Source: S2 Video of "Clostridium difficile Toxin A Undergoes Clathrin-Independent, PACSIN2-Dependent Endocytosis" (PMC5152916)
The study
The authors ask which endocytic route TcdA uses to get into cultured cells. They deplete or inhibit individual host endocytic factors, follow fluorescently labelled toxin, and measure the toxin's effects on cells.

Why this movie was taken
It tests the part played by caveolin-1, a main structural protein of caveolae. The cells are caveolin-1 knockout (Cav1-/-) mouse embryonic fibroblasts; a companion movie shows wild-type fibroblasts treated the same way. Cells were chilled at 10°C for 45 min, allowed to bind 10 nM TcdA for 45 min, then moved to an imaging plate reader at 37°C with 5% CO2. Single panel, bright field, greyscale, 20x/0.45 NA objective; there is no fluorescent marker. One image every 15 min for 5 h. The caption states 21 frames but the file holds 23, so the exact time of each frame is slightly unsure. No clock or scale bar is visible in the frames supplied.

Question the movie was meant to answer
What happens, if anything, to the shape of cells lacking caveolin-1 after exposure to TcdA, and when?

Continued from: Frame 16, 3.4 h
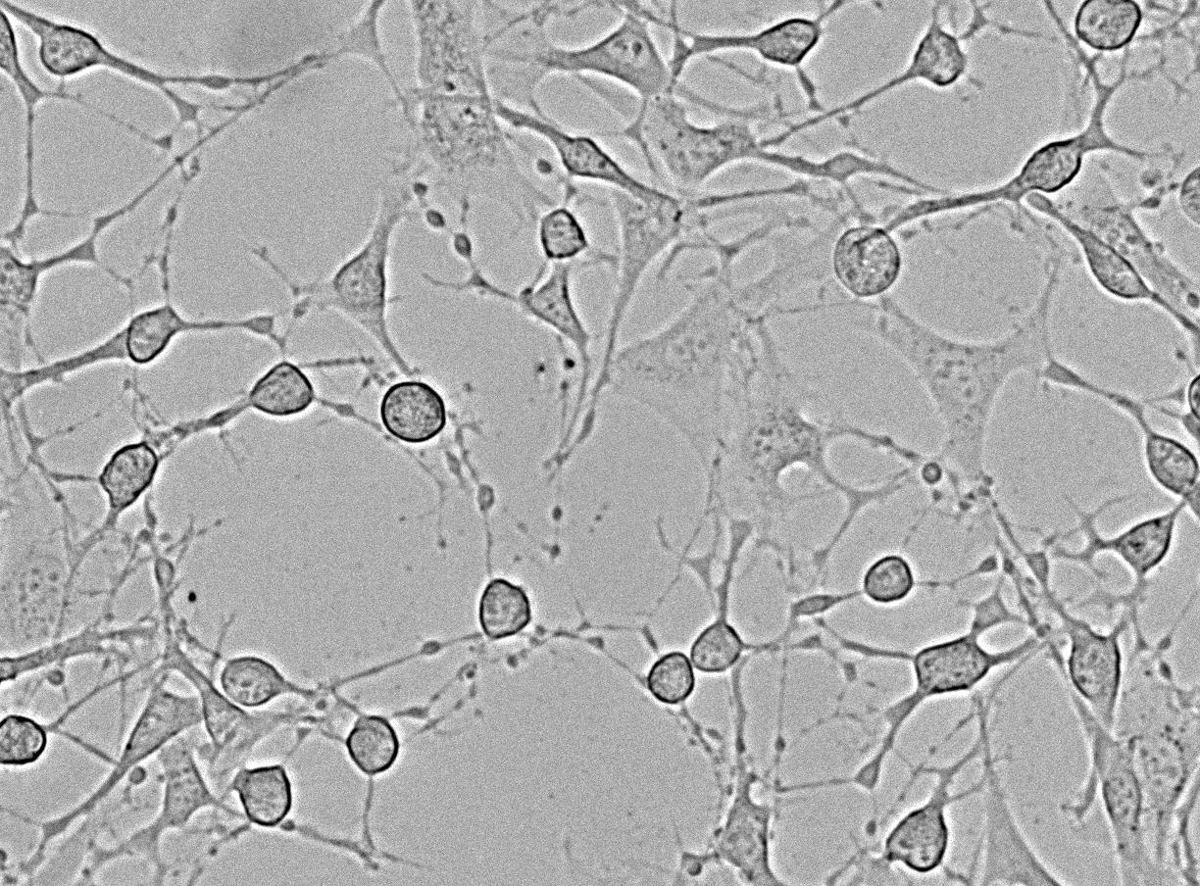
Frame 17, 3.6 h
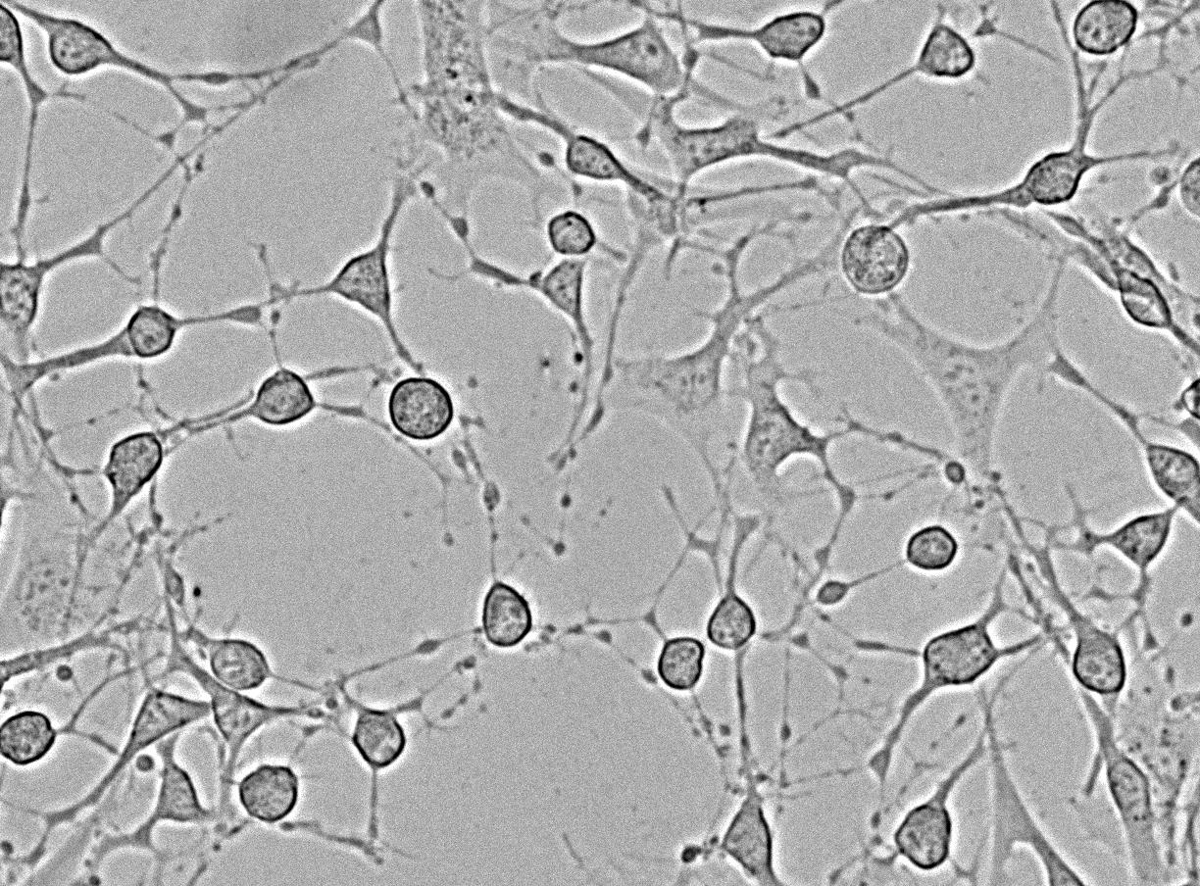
Rho-GTPase loss is now overtaking the slower caveolin-1-null cells. Within about 15 minutes the large flat cell right of centre goes from an open-holed sheet to a thick, concave, branched body. Its flat left-hand neighbour is a step behind: its sheet has shrunk to a faint, still thin body drawn toward a broad process that reaches to the granular round cell. The slow loss of sheet area followed by quick collapse suggests that the remaining adhesions and actin fail together past a threshold, though 15-minute sampling cannot resolve this.

Earlier responders continue towards rounding: the small angular cell near the upper centre becomes round, as does one below the round gap. The spherical cell right of centre shifts away from the bead on its left-hand tether, which lengthens, while its right-hand tether thins until it is hard to see; it is probably now weakly anchored.

Triangular cells below the round gap narrow and thicken, so the flattening noted at 3.4 h was not lasting recovery. The broad cells at the upper centre and right are still flat, so timing remains uneven.

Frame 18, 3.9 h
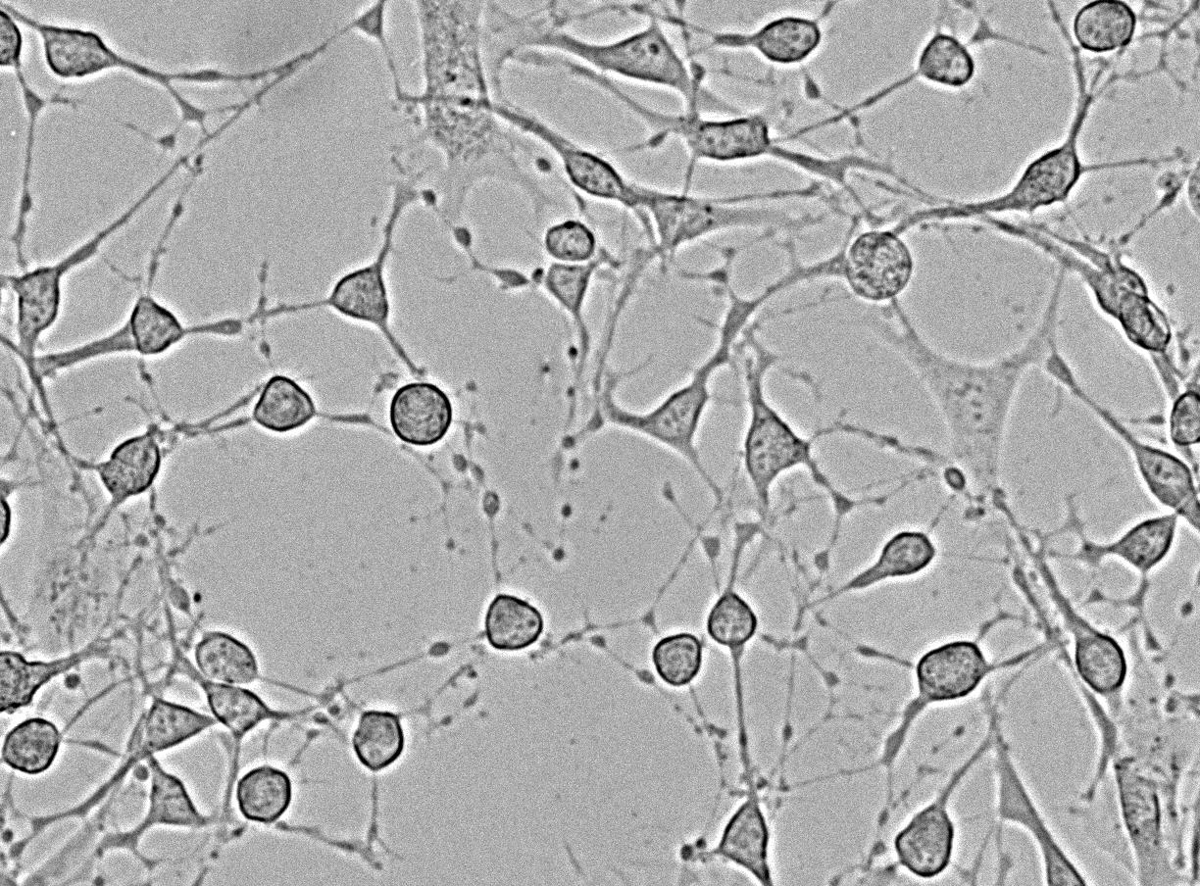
Rho-GTPase loss is reaching the remaining late responders. The faint, sheet-like cell near the centre collapses in one sampling interval into a thick, concave body on thin arms, repeating the quick late phase seen at 3.6 h in its right-hand neighbour. A broad cell above it becomes a dense, block-like body, and the concave cell just below and to its right narrows further. Failure of actin support probably lets the sheets retreat around a few surviving attachments.

Rounding is not smoothly one-way. The nearly spherical cell right of centre becomes a teardrop: its body shifts toward the bead on its tether, which is replaced by a thick, tapering tail, while a fine strand still runs from its other side. Cytoplasm and membrane are probably flowing along a still-attached tube, so this is not clear respreading.

The broad cell at the right slims but stays flat, as does the upper-centre cell, so the response remains uneven.

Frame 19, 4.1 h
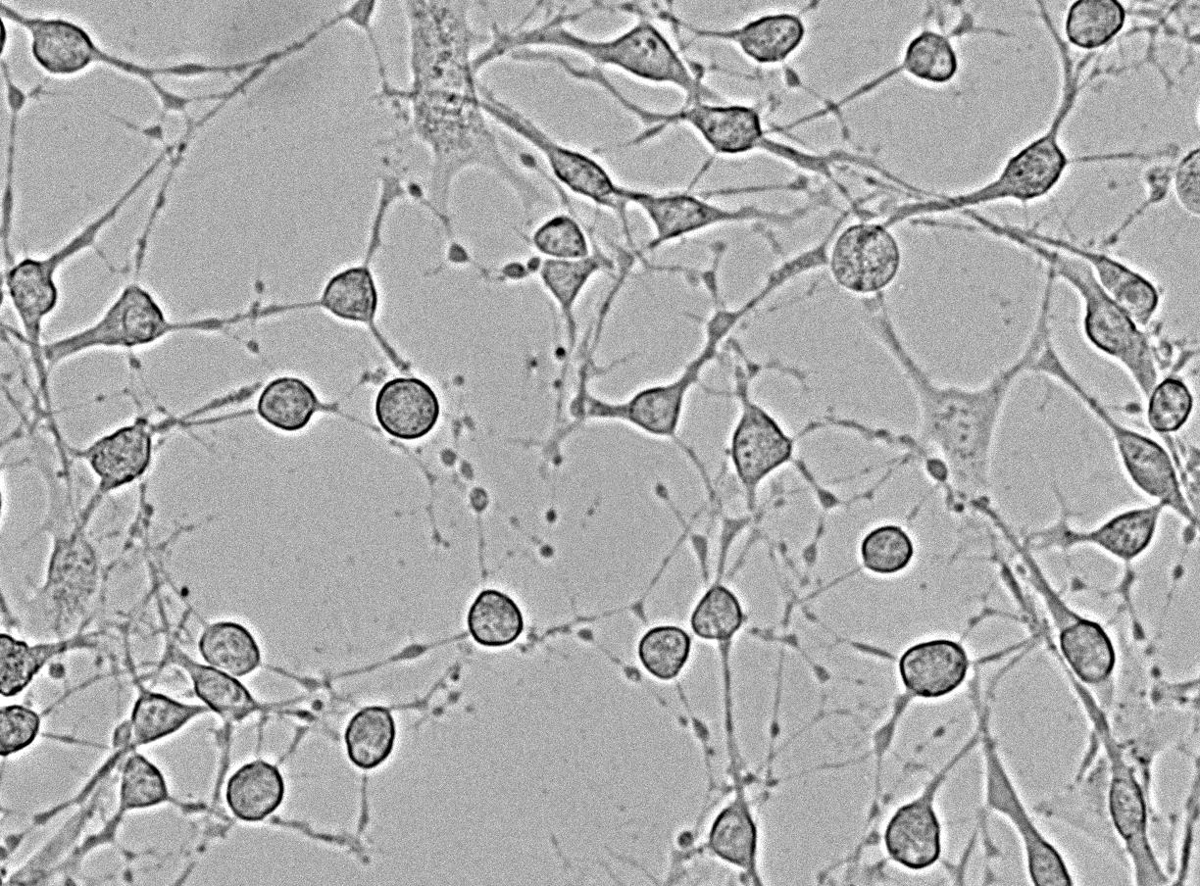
Rho-GTPase loss keeps driving these caveolin-1-null cells toward rounding, and the teardrop cell right of centre now supports the 3.9 h reading: within one interval its thick tail is gone and its body is spherical on a fine thread. Its cytoplasm probably flowed back once that attachment or its internal support gave way, so the tail was a detour rather than recovery. The angular cell on the upper-left rim of the round gap also becomes round.

Late responders lose more sheet. The overlapping pair at the right draws apart into two smooth, tapering bodies; a faint wedge near the upper centre thickens into a spindle, and the granular flat cell at the lower left narrows. The broad cell at the right thins its left arm but keeps a flat centre. A few small rounded cells become slightly angular, probably from tether tension.

The upper-centre cell keeps a thin, granular body, but its lower margin is no longer an intact sheet: a deep concave bay separates arms whose edges have sharpened. Slower cells passed through this same holed-sheet stage before collapsing, so it is probably losing actin support too, only later.

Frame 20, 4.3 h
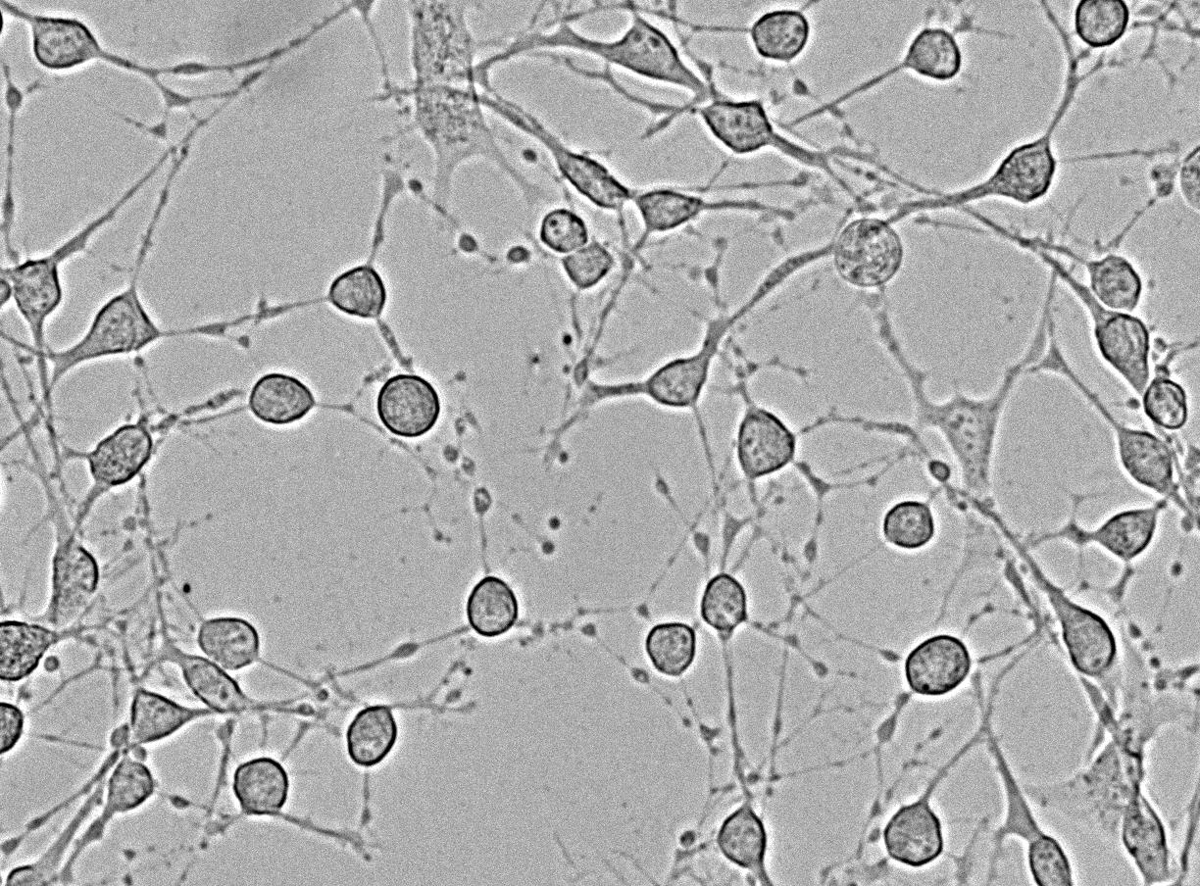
Rho-GTPase loss continues to turn arm-bearing caveolin-1-null cells into rounded bodies, now mostly by clearing the last broad attachments. In the touching pair near the upper centre, the lower cell loses its wide, concave base and thick tail and becomes compact on fine threads, while the upper one rounds from a blunt wedge. An elongated cell at the upper right also draws up into a rounder body, as expected when cytoplasm returns from arms that no longer hold an actin-supported sheet.

Late responders lose more spread area. The granular flat cell at the lower left becomes a narrow, sharply outlined body, and the broad cell at the right thickens as its flat centre finally contracts. At the lower right a thin sheet lets go on one side first: a clear opening widens there as its granular centre shifts past a neighbouring spindle toward the side still attached.

Rounded cells are still pulled by their tethers: one above the round gap turns egg-shaped toward its thread, and the sphere right of centre shifts and becomes slightly angular. These small distortions are not respreading. Two cells, at the upper centre and lower right, are still thin, though the bay in the upper-centre cell's lower margin deepens and its arms narrow.

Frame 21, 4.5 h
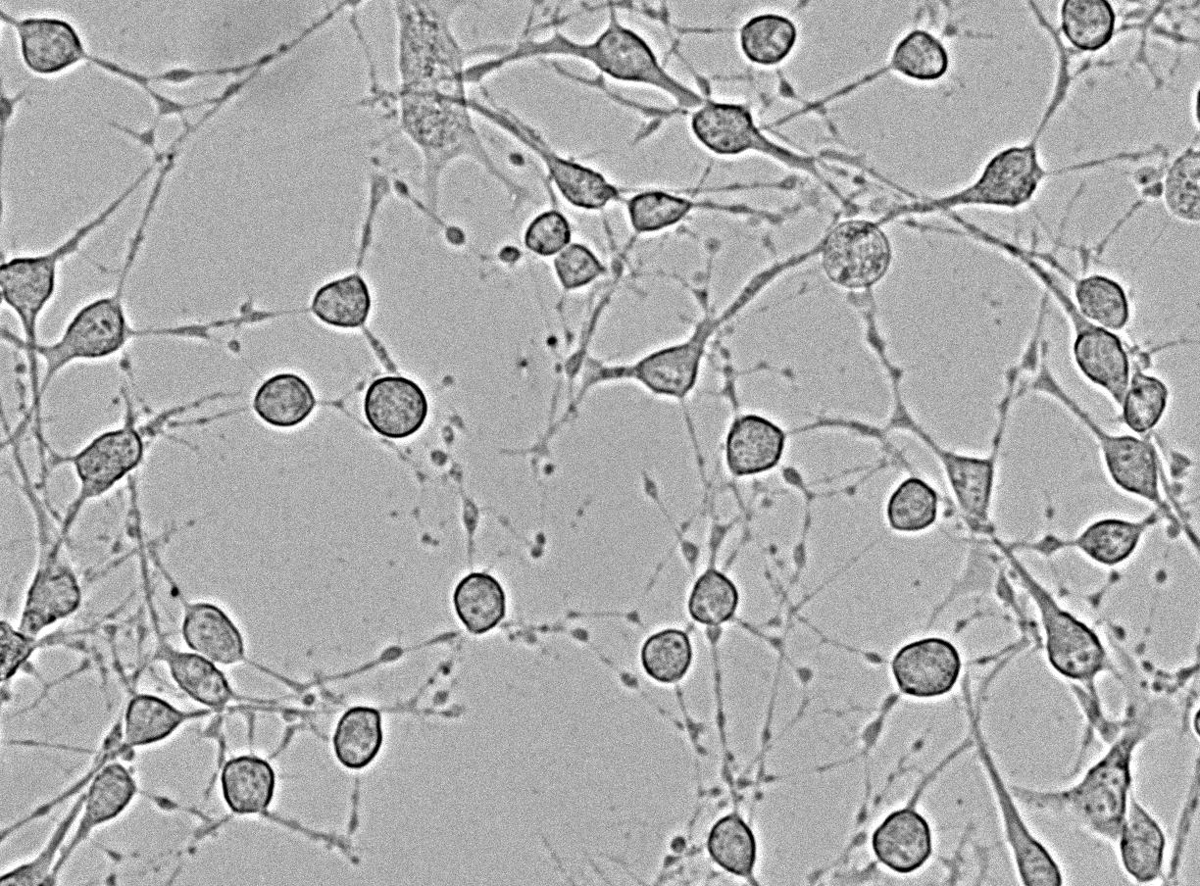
Rho-GTPase loss now appears to claim two of the slowest caveolin-1-null cells. The broad cell at the right finishes the contraction that began at 4.3 h: its pale, concave body shrinks to a small, sharp-sided block, and its tapered arms become thin and beaded. The thin sheet at the lower right, already loose on one side, pulls together in one interval into a thicker body with concave sides. This fits earlier late collapses, in which actin support and adhesions probably fail together.

Earlier responders lose more of their arms. The triangular cell left of the round gap becomes egg-shaped, and a small rounded cell right of centre shifts toward a tether bead that is no longer distinct, perhaps because its contents were drawn into the body.

The upper-centre cell still has a thin, flat body. It may be partly resistant or simply slower, but nearly every other cell in view has now retracted or rounded without caveolin-1.

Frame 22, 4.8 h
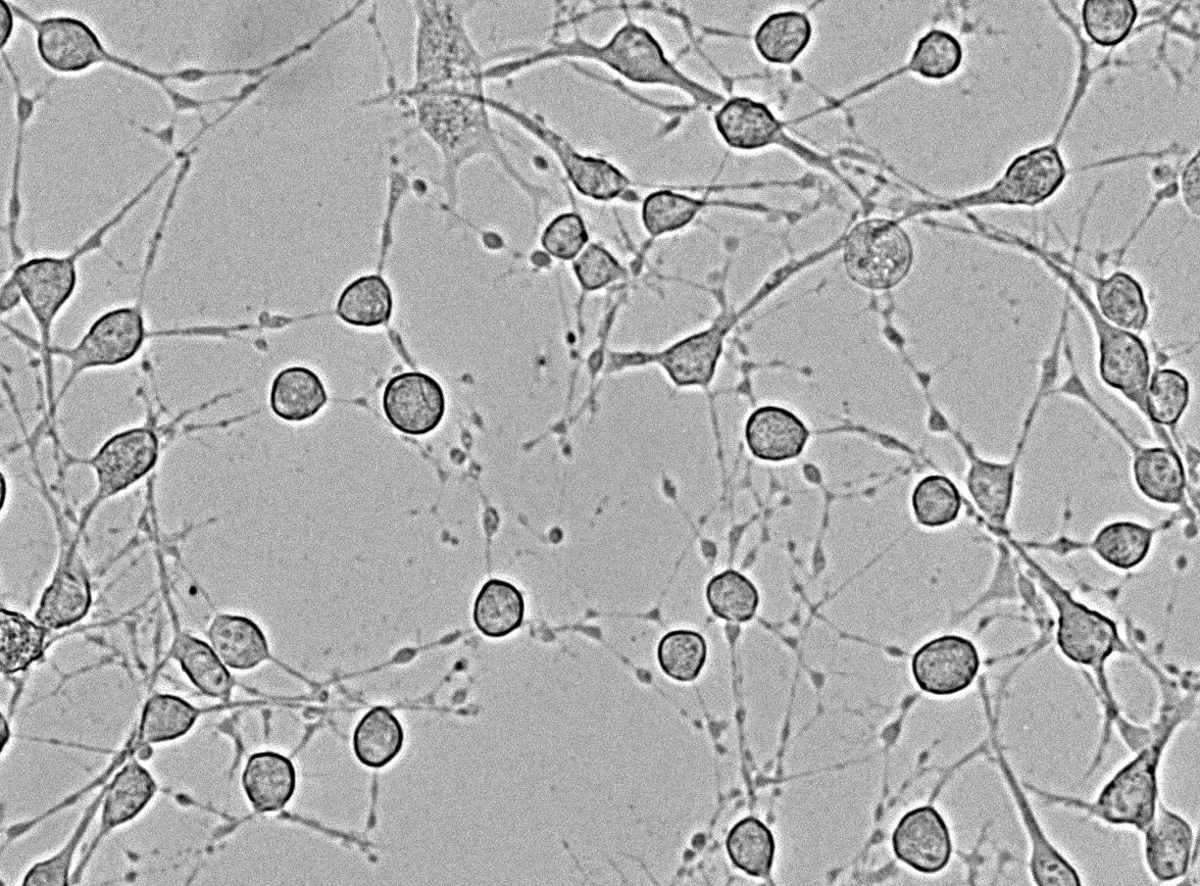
Rho-GTPase loss is now mostly finishing collapses already under way in these caveolin-1-null cells. The late sheet at the lower right continues past its first contraction: its broad left-hand flange has shrunk to a thin strand and its body is a narrower, thicker wedge. A tapering cell at the right edge loses its wide shoulder and becomes oval on a thinner arm, probably as cytoplasm drains back from a process that lacks actin support. A triangular cell left of the upper centre and an angular one right of centre also round up.

Attachments fail unevenly. The spindle above the lower-right cell shortens but becomes angular, its corners still drawn out along strands, so surviving anchors probably still constrain its rounding.

The upper-centre cell remains flat nearly five hours into warming, and no retracted cell clearly respreads. The collapse therefore looks lasting and nearly population-wide, consistent with toxin entry without caveolin-1, though one cell's resistance or lower dose remains unexplained.

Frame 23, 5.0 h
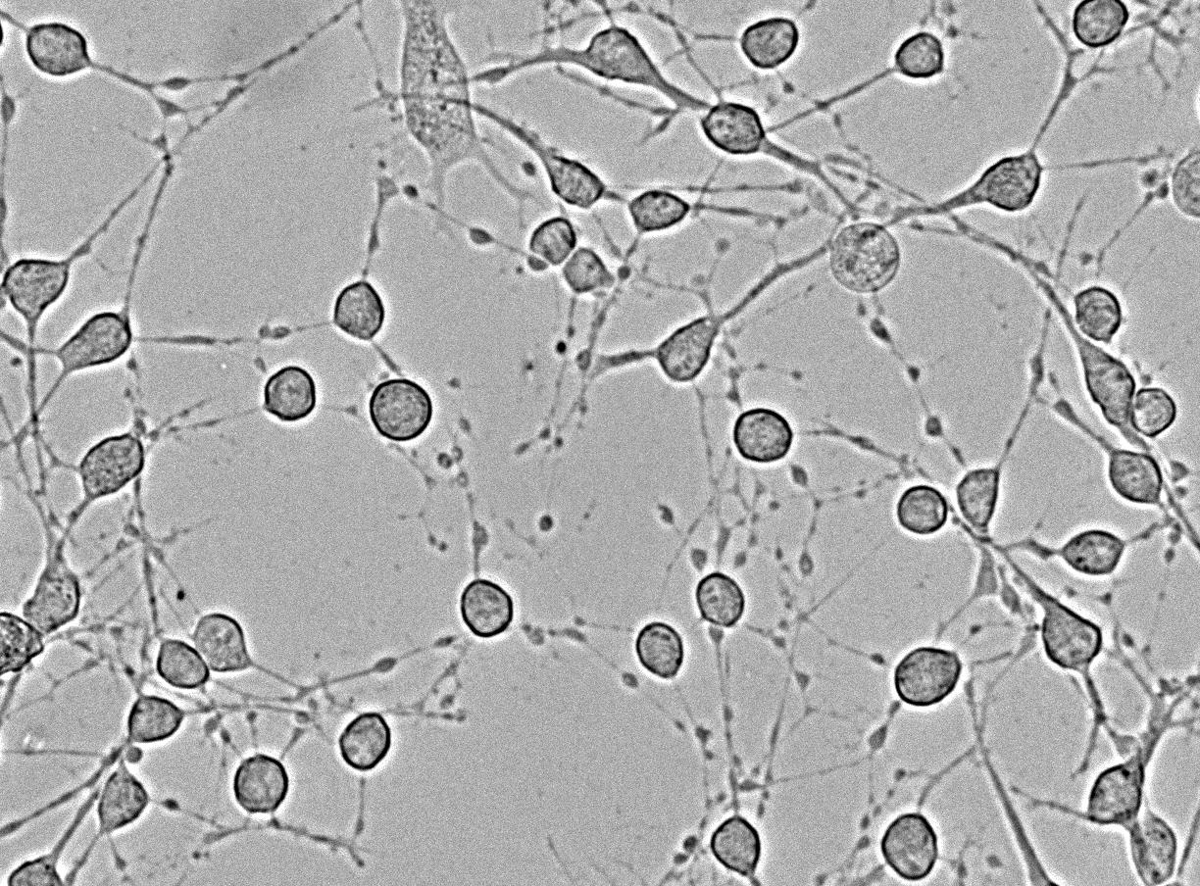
Rho-GTPase loss may now be reaching the last flat caveolin-1-null holdout, but only slowly. The upper-centre cell tapers along its upper flank and its remaining lower arms thin, giving a more spindle-like outline with smoother edges, while the middle of its body keeps its width and has not thickened like the collapsed cells. This favours a slow cell over a resistant one, though ordinary motility is not excluded. It is the cell that sat compact and granular just after the chill; perhaps it bound or took up less toxin, which is a guess.

Elsewhere, cells already retracted lose their remaining corners. The concave-sided cell right of centre becomes a teardrop, the triangular cell near the centre turns egg-shaped, and the late-collapsing cell at the lower right rounds further. Bodies probably round by cortical tension once actin-supported arms give way. A neighbour at the right instead becomes more lemon-shaped, pulled between two tethers, so attachments still resist.

Rounded cells keep intact outlines, without obvious lysis. By five hours, nearly every cell in view has retracted or rounded without caveolin-1, so it is probably not essential for TcdA entry; whether its loss slows entry needs the wild-type timing.

